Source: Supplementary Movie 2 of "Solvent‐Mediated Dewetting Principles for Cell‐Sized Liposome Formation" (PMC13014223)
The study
The authors use a PDMS/glass capillary chip to make water-in-oil-in-water double emulsions, meaning an aqueous core inside a thin shell of lipid dissolved in oil, in an aqueous outer phase. They study how the solvents in the shell affect the droplets. The system is cell-free.

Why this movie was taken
It is part of the basic description of the droplets after collection. In the standard recipe the core contains 8 wt% PEG, the shell is 60% hexanol and 40% paraffin oil with DOPC lipid, and the outer phase contains 5 wt% glycerol and 1.5 wt% poloxamer 188. Hexanol dissolves lipid well, is slightly water-soluble and is moderately volatile; paraffin oil is a poorer lipid solvent. The text cites the movie when describing droplets in a thin glass chamber with semipermeable tape walls, but the exact chamber and position are not stated for it. Single panel, transmitted-light view, no fluorescence; colours at edges are not markers. A printed label and arrow mark a double emulsion. Scale bar 50 µm. No clock is printed and the frame interval is not stated.

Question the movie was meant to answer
Do the shape of the droplets and the distribution of the oil shell change over time after collection, and if so, how?

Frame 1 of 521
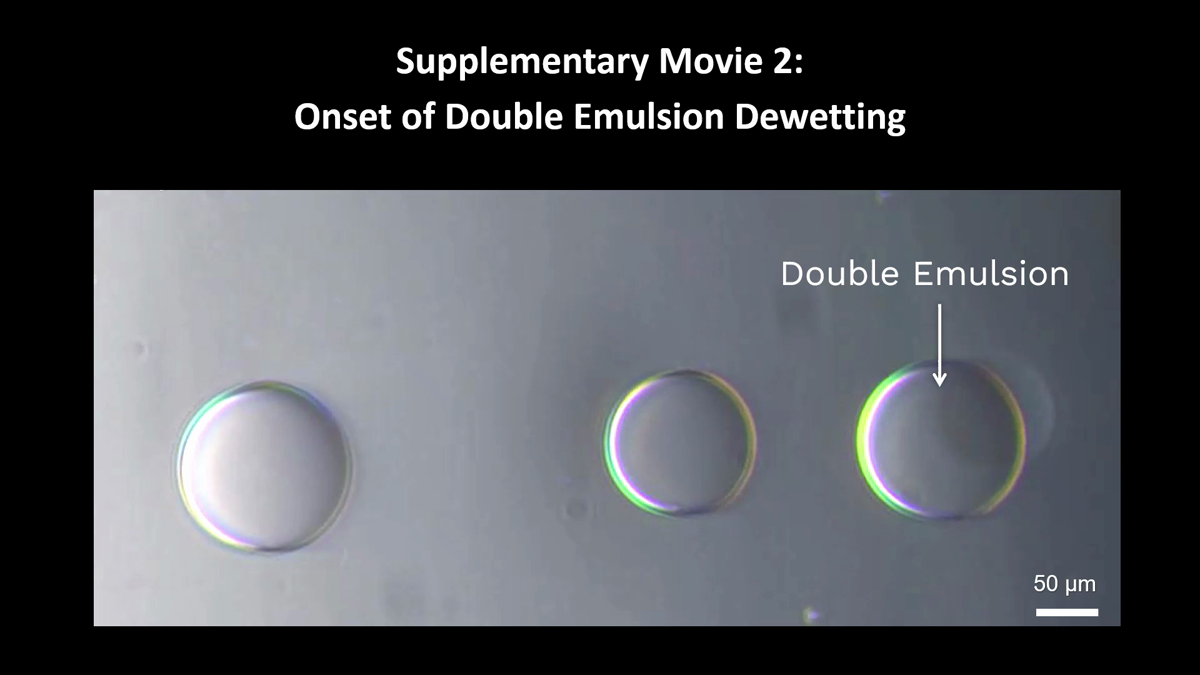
The droplets are cell-free precursors of liposomes: each holds a PEG-containing aqueous core inside a shell of hexanol and paraffin oil carrying dissolved DOPC. DOPC should coat both oil-water interfaces as monolayers, with its tails in the oil, while poloxamer 188 helps to stabilise the outer surface. In related systems, hexanol leaving for the surrounding water makes the remaining oil a poorer lipid solvent, so the two monolayers begin to attract each other. Where they meet, they can zip into a bilayer and push the oil aside into a pocket, which is dewetting. The movie asks whether and how the collected droplets take this path.

For now, interfacial tension keeps all three droplets round, roughly 120–140 µm across, and each has a closed rim with no distinct oil cap. The shells therefore appear still to wrap their cores, although hexanol loss may already have begun unseen. The brighter rim lies on the same side of every droplet, so it probably reflects uneven illumination and refraction rather than thicker oil there. A faint arc beside the labelled droplet could be an out-of-focus object or an early bulge; one frame cannot decide, nor can it show whether any bilayer exists.

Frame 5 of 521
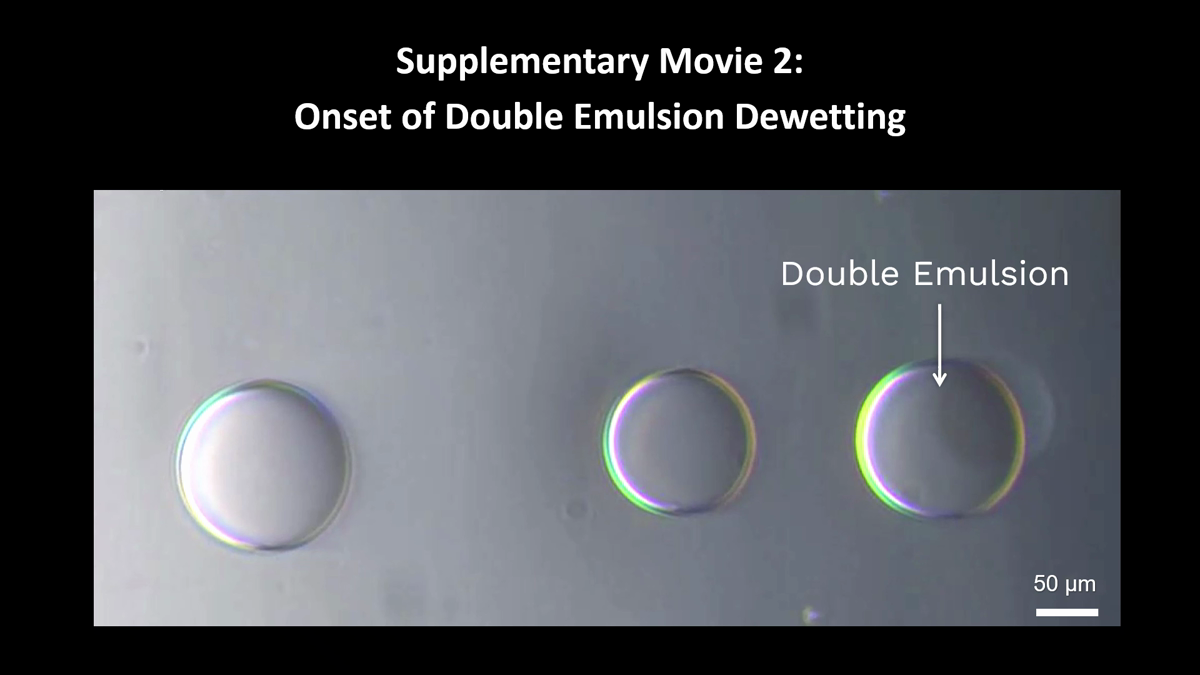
The droplets have not visibly changed state: all three keep round outlines, the same sizes and closed rims, so interfacial tension still holds each core and shell in a near-spherical shape. No oil cap grows and no contact angle opens between core and oil. Over so few frames this does not rule out slow hexanol loss, which could change the shell's composition before its shape responds.

The pale arc beside the labelled droplet persists, and a faintly darker area inside the same side of that droplet may belong to the same rounded object. It could be an oil pocket lying partly above or below the core, which would mean dewetting has already begun there, or a separate out-of-focus droplet. Its outline does not clearly grow, so neither reading gains ground. The droplets shift together very slightly, probably by passive drift in the outer phase.

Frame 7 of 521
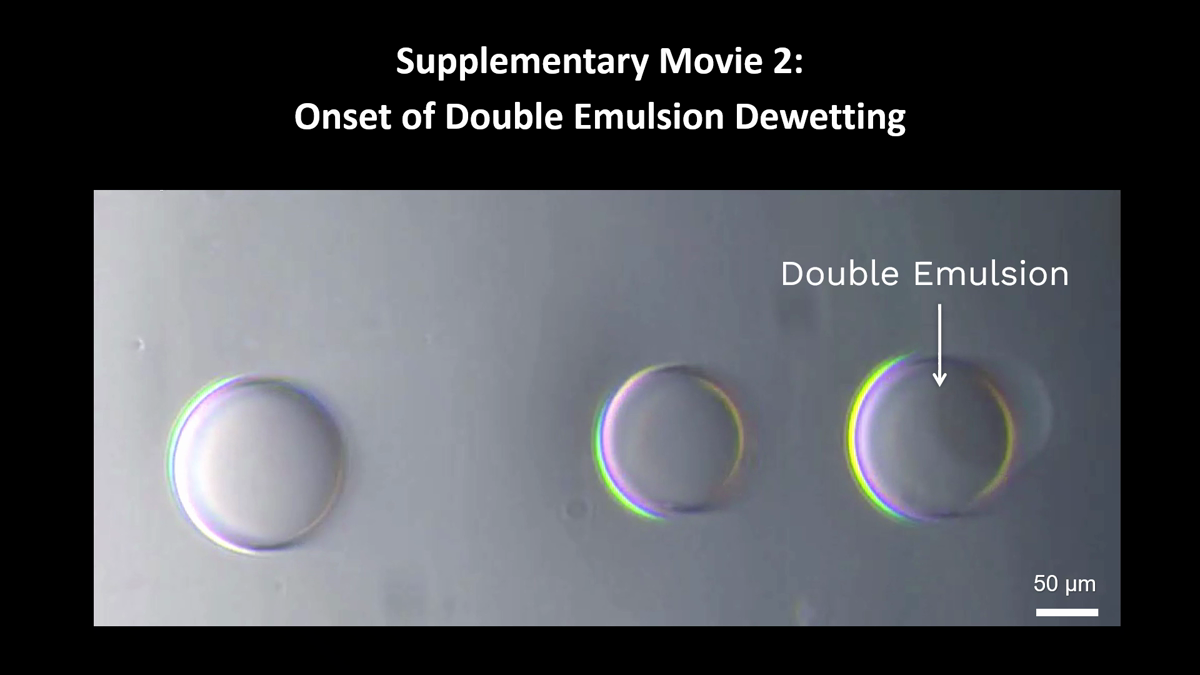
The droplets keep their size and near-round shape, so interfacial tension still dominates and no core has visibly separated from its oil. The rims do change: in all three droplets the bright side becomes bolder, and the opposite side becomes thinner and fainter, most clearly in the middle and labelled droplets. Dewetting could thin the shell on one side, but oil pockets in separate droplets need not all point the same way. Small specks fade or sharpen at the same time, so a focus change under slanted illumination is the likelier cause and may also explain much of the shared sideways shift.

The pale arc stays nearly in place while the labelled droplet's nearby rim shifts away, so more of it is exposed, like a shallow cap. That could be an oil pocket emerging at another depth, but a separate out-of-focus object fits its failure to follow the droplet at least as well. Hexanol loss and monolayer adhesion remain inferred.

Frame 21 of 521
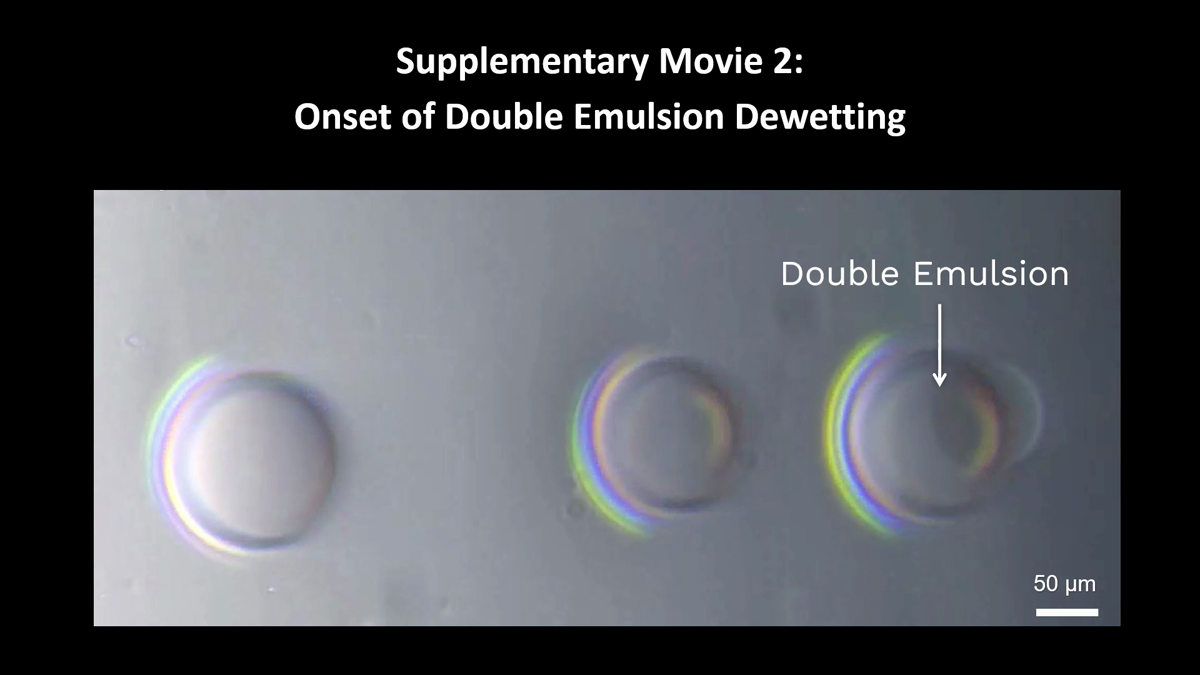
The droplets have not visibly changed state: all three keep round outlines, so interfacial tension still holds each shell closed around its core. Their rims split into broad fringes together, as expected when focus moves away from their equators, so the fringes say nothing about shell thickness.

The pale arc beside the labelled droplet does the opposite: it sharpens into a compact cap while the rims blur, and a darker curved boundary inside the droplet seems to continue it. It therefore probably belongs to one rounded body at another depth that overlaps the droplet in projection. An oil pocket is possible, since oil rich in hexanol and paraffin is lighter than the PEG core and would tend to sit above it. But oil should bend light strongly, and this body is far fainter than the oil-bearing rims, so a separate aqueous droplet or vesicle fits at least as well. Sharpening is not growth, and the other two droplets show no such cap. Hexanol loss and monolayer adhesion remain unseen.

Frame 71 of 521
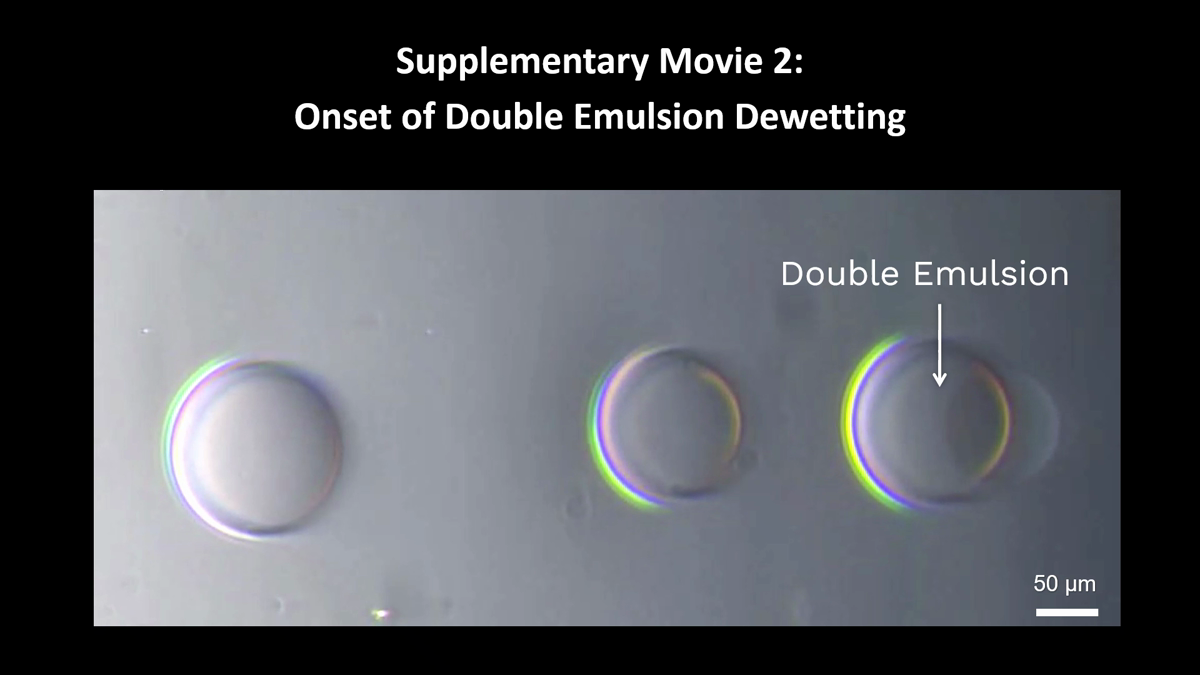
The droplets have not visibly begun dewetting. Their rims blur into wide fringes and then narrow again, while the bright patch inside the middle and labelled droplets shrinks to a spot and spreads back into a thin arc. A shell redistributing its oil would be unlikely to reverse in step across droplets, so this is refocusing through curved, refracting interfaces. The equators are still not fully sharp, but all three droplets keep their round outlines and sizes, so interfacial tension still sets their shape.

The pale cap fades as the equators sharpen, again placing its rounded body at another depth. Its sideways displacement reverses with focus, so that says little. At right angles to this, however, the body and the labelled droplet drift in opposite directions and slide past each other by roughly 20 µm. An oil pocket rolling over its core could do this, but a separate object carried by different flow at another depth is the simpler reading. Hexanol loss could continue without changing these outlines, and no zipping front is visible.

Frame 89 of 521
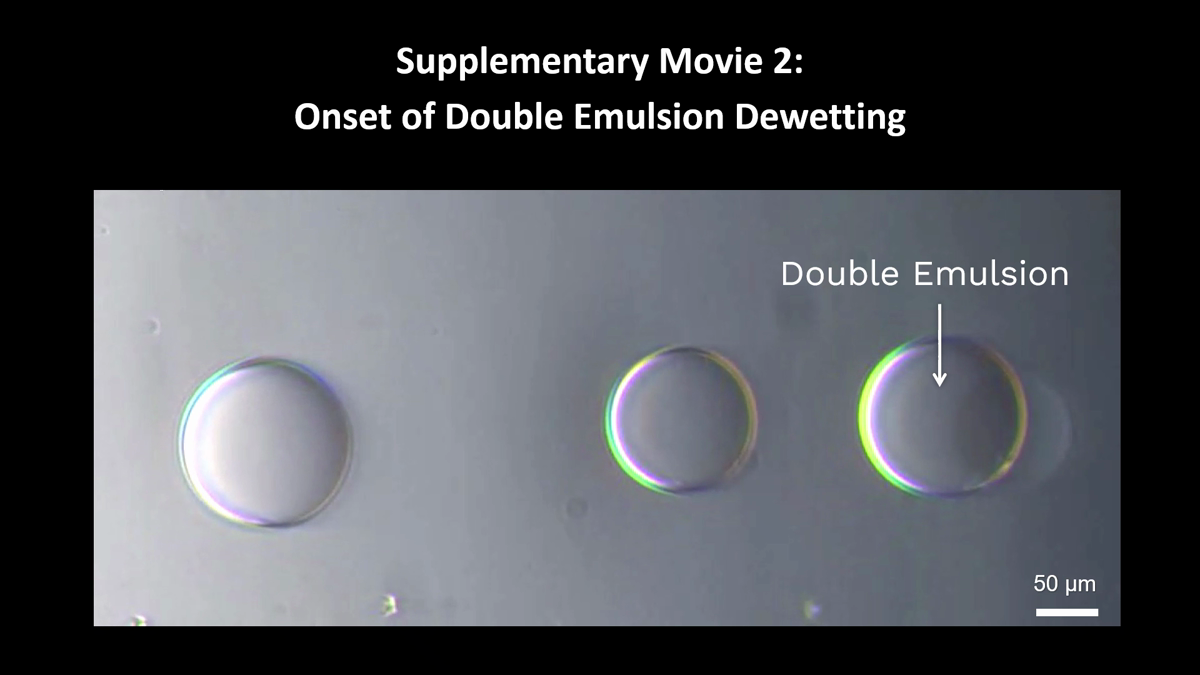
The labelled droplet probably begins to dewet at the end of this interval. From about frames 83–89 the lower part of its rim, on the side facing the pale body, changes from a smooth line into small bright lumps along a stretch of roughly 40 µm, with the first hint of an edge just inside. Oil breaking up and being pushed aside where the two DOPC monolayers first meet would look like this. Focus moves onto the equators at the same time, but the other two droplets' rims only become thin and smooth, so refocusing alone does not explain a change confined to one droplet. Its diameter and round outline hold, and no bilayer is resolved.

The middle and largest droplets stay closed. Each shell looks only a few micrometres thick at the equator, but refraction and uneven illumination prevent a reliable thickness. A small shadow at the middle droplet's rim stays put as the droplet shifts, so it is probably not an opening. The pale body fades as the equators sharpen and does not grow, so nothing suggests that it receives oil. Any hexanol loss remains unseen.

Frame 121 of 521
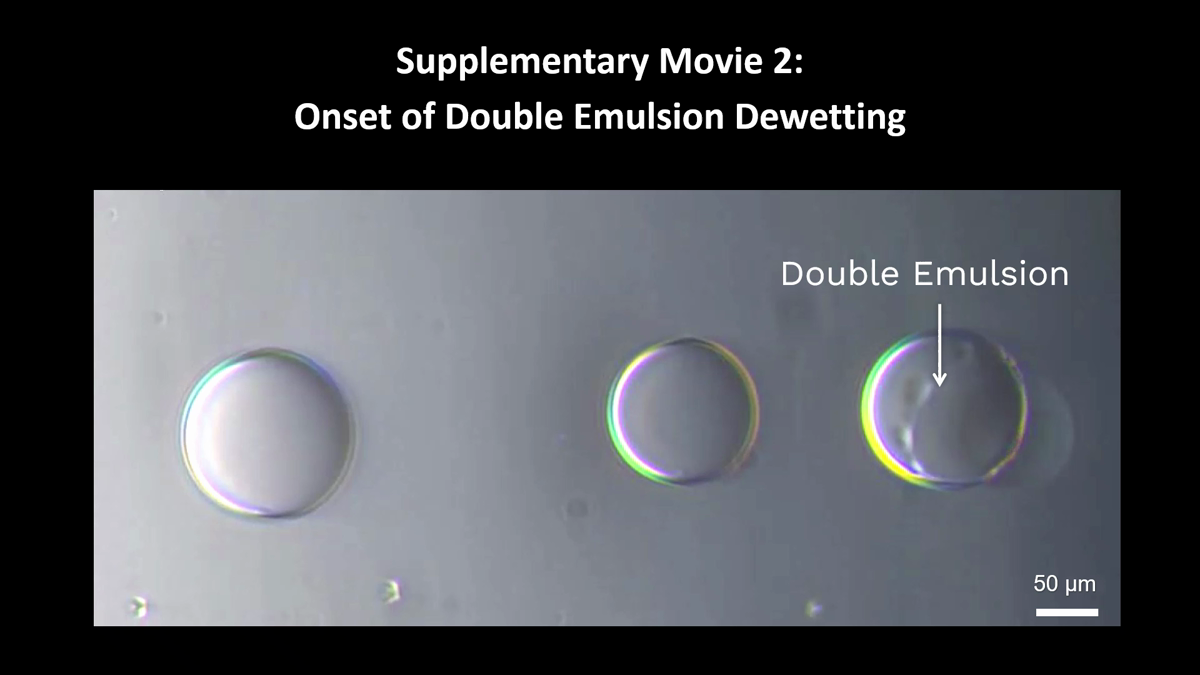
The labelled droplet is now dewetting in earnest: from the lumpy stretch of its lower rim, on the side facing the pale body, a front spreads inward and sweeps across about two-thirds of the droplet in roughly 30 frames, at about 2–3 µm per frame. The spreading patch leaves a smooth area behind, while its curved edge gathers uneven bright lumps, as expected if the two DOPC monolayers are zipping together and pushing oil ahead of them. The shell behind the front turns thin and beaded, probably from trapped oil remnants. The other droplets stay unchanged, so refocusing cannot explain this.

The long quiet period followed by a fast sweep suggests that nucleation was limiting: hexanol loss may have made adhesion favourable before a local thin spot started it. In a related octanol system, the wait before dewetting also varied greatly between droplets although the process itself was then rapid, which its authors read as a kinetic barrier [PMC13102286]. Bilayer formation itself remains inferred. The core stays round, and no oil cap has yet bulged out. The pale body neither grows nor receives the displaced oil, so it is probably a neighbouring out-of-focus object.

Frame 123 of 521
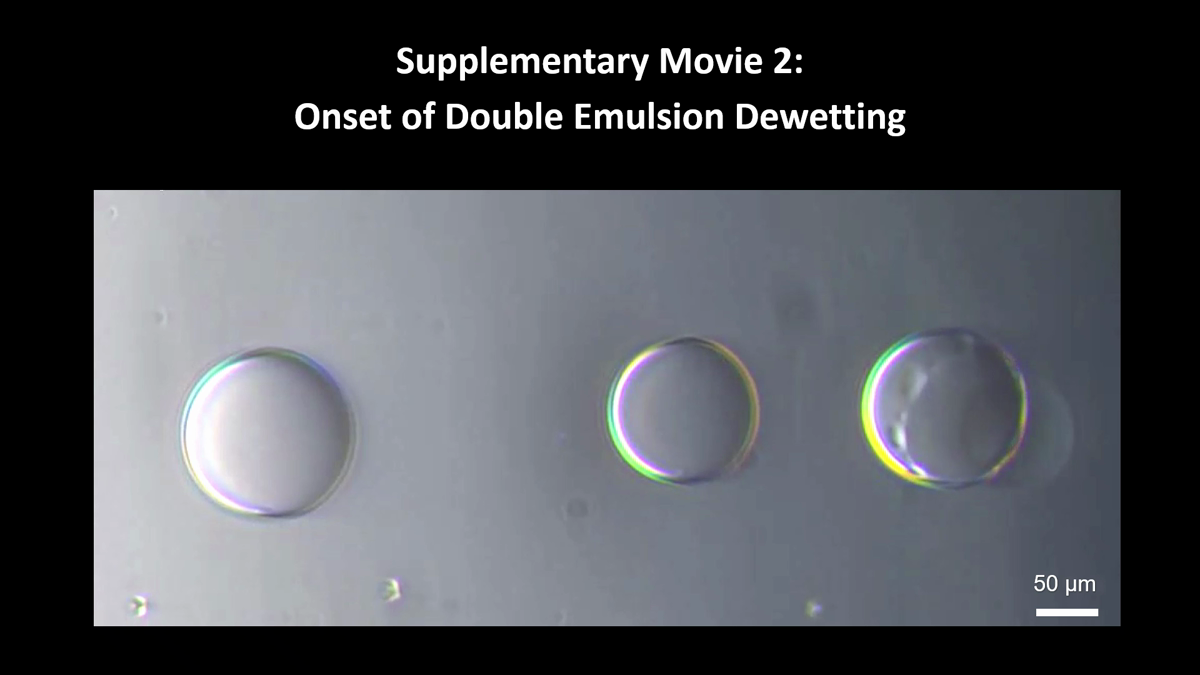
The labelled droplet keeps dewetting, and its front moves several micrometres further toward the far rim in two frames, about the average pace of the sweep so far. The smooth patch widens toward both that side and the top of the droplet. If the DOPC monolayers are zipping together behind the front, each new stretch of adhered membrane lowers the interfacial energy and so pays for pushing viscous oil ahead. That oil probably forms the bright lumps along the edge, now squeezed into a narrower crescent.

The lumps stay separate, so the front is uneven, with oil collecting in discrete blobs instead of one smooth ridge. The rim behind it remains thin and slightly irregular, consistent with a little oil left there. The droplet stays round, so the displaced oil still lies within a thin shell and has not bulged out. The other two droplets and the pale cap do not change, which again argues against refocusing and against oil draining into the cap.

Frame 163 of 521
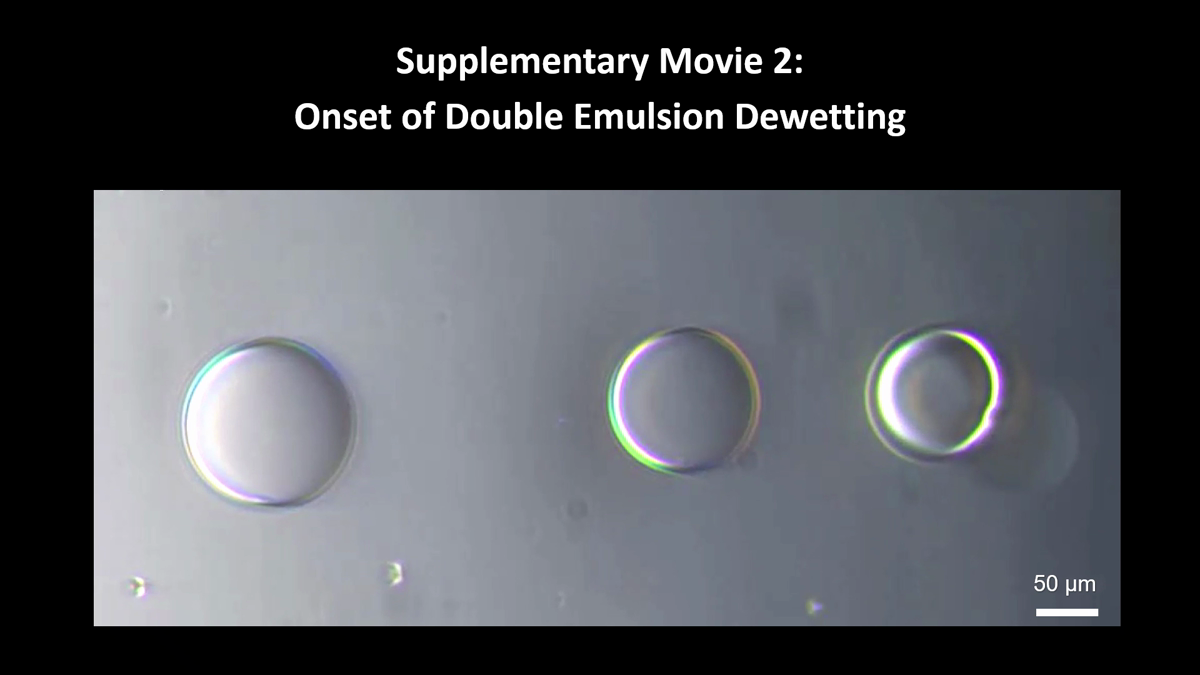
The labelled droplet finishes its visible sweep, and its oil then probably starts to draw back over the core. The lumps at the front, probably oil, gather at the rim opposite the starting side and merge by about frame 150. From about frame 143, as the sweep ends, the bright outline contracts steadily from roughly 134 to 111 µm. If that outline still bounded the whole droplet, about 40% of its volume would have gone within some 20 frames. It more likely now marks the oil alone, which rounds up into a lens above or below the core as adhering DOPC monolayers free more of the core surface. The exposed part would be hard to see, because PEG solution should contrast only weakly with the glycerol phase outside.

The bright ring thickens inward, as a thickening lens should, and a faint glow stays outside the retreating edge on the side where the front began. No core outline is resolved, however, so osmotic water loss or a leak cannot be excluded. A small notch appears on the retreating edge only in the last few frames, perhaps where the oil edge briefly caught.

The other droplets keep their sizes, and the pale body stays behind as the edge withdraws, so it is a separate object.

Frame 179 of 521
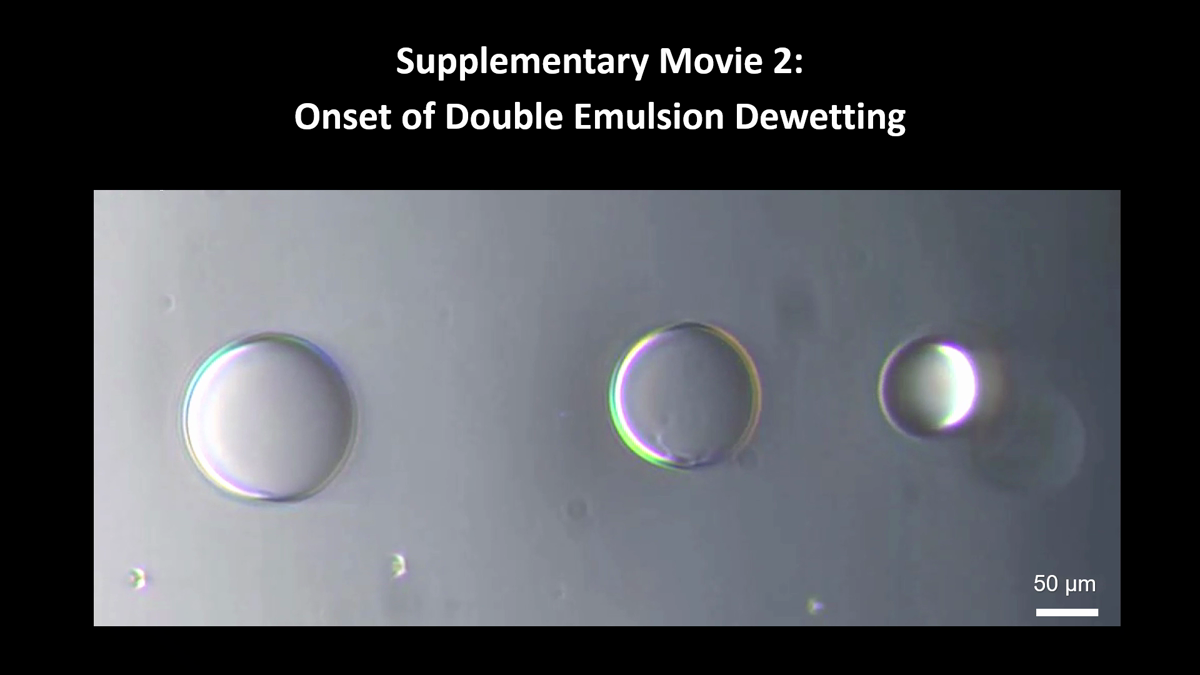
The labelled droplet's oil keeps gathering into a compact body: its bright outline shrinks from about 111 to 81 µm, at nearly 2 µm per frame and without slowing. Osmotic shrinkage of a whole droplet should slow as trapped PEG concentrates, so this steady pace fits oil being pulled off its core by monolayer adhesion better. The inner patch on the side the front swept toward fades and a broad bright crescent takes over opposite, as expected when a lens-like oil drop replaces a thin shell. A drop this size would equal an original shell about 5 µm thick, so the bright body could be almost all oil.

The core's fate is not settled by these frames. No burst or sudden collapse is seen, and a faint glow flanks the oil on the side it has vacated, where a weakly contrasting core would lie, but its outline is not yet clear.

The middle droplet now begins its own opening: from about frame 170 small irregularities appear at its lower rim and grow into a lumpy curved front that moves inward, while its diameter holds. A second droplet starting independently suggests shared solvent loss with locally timed nucleation. The largest droplet remains unchanged.

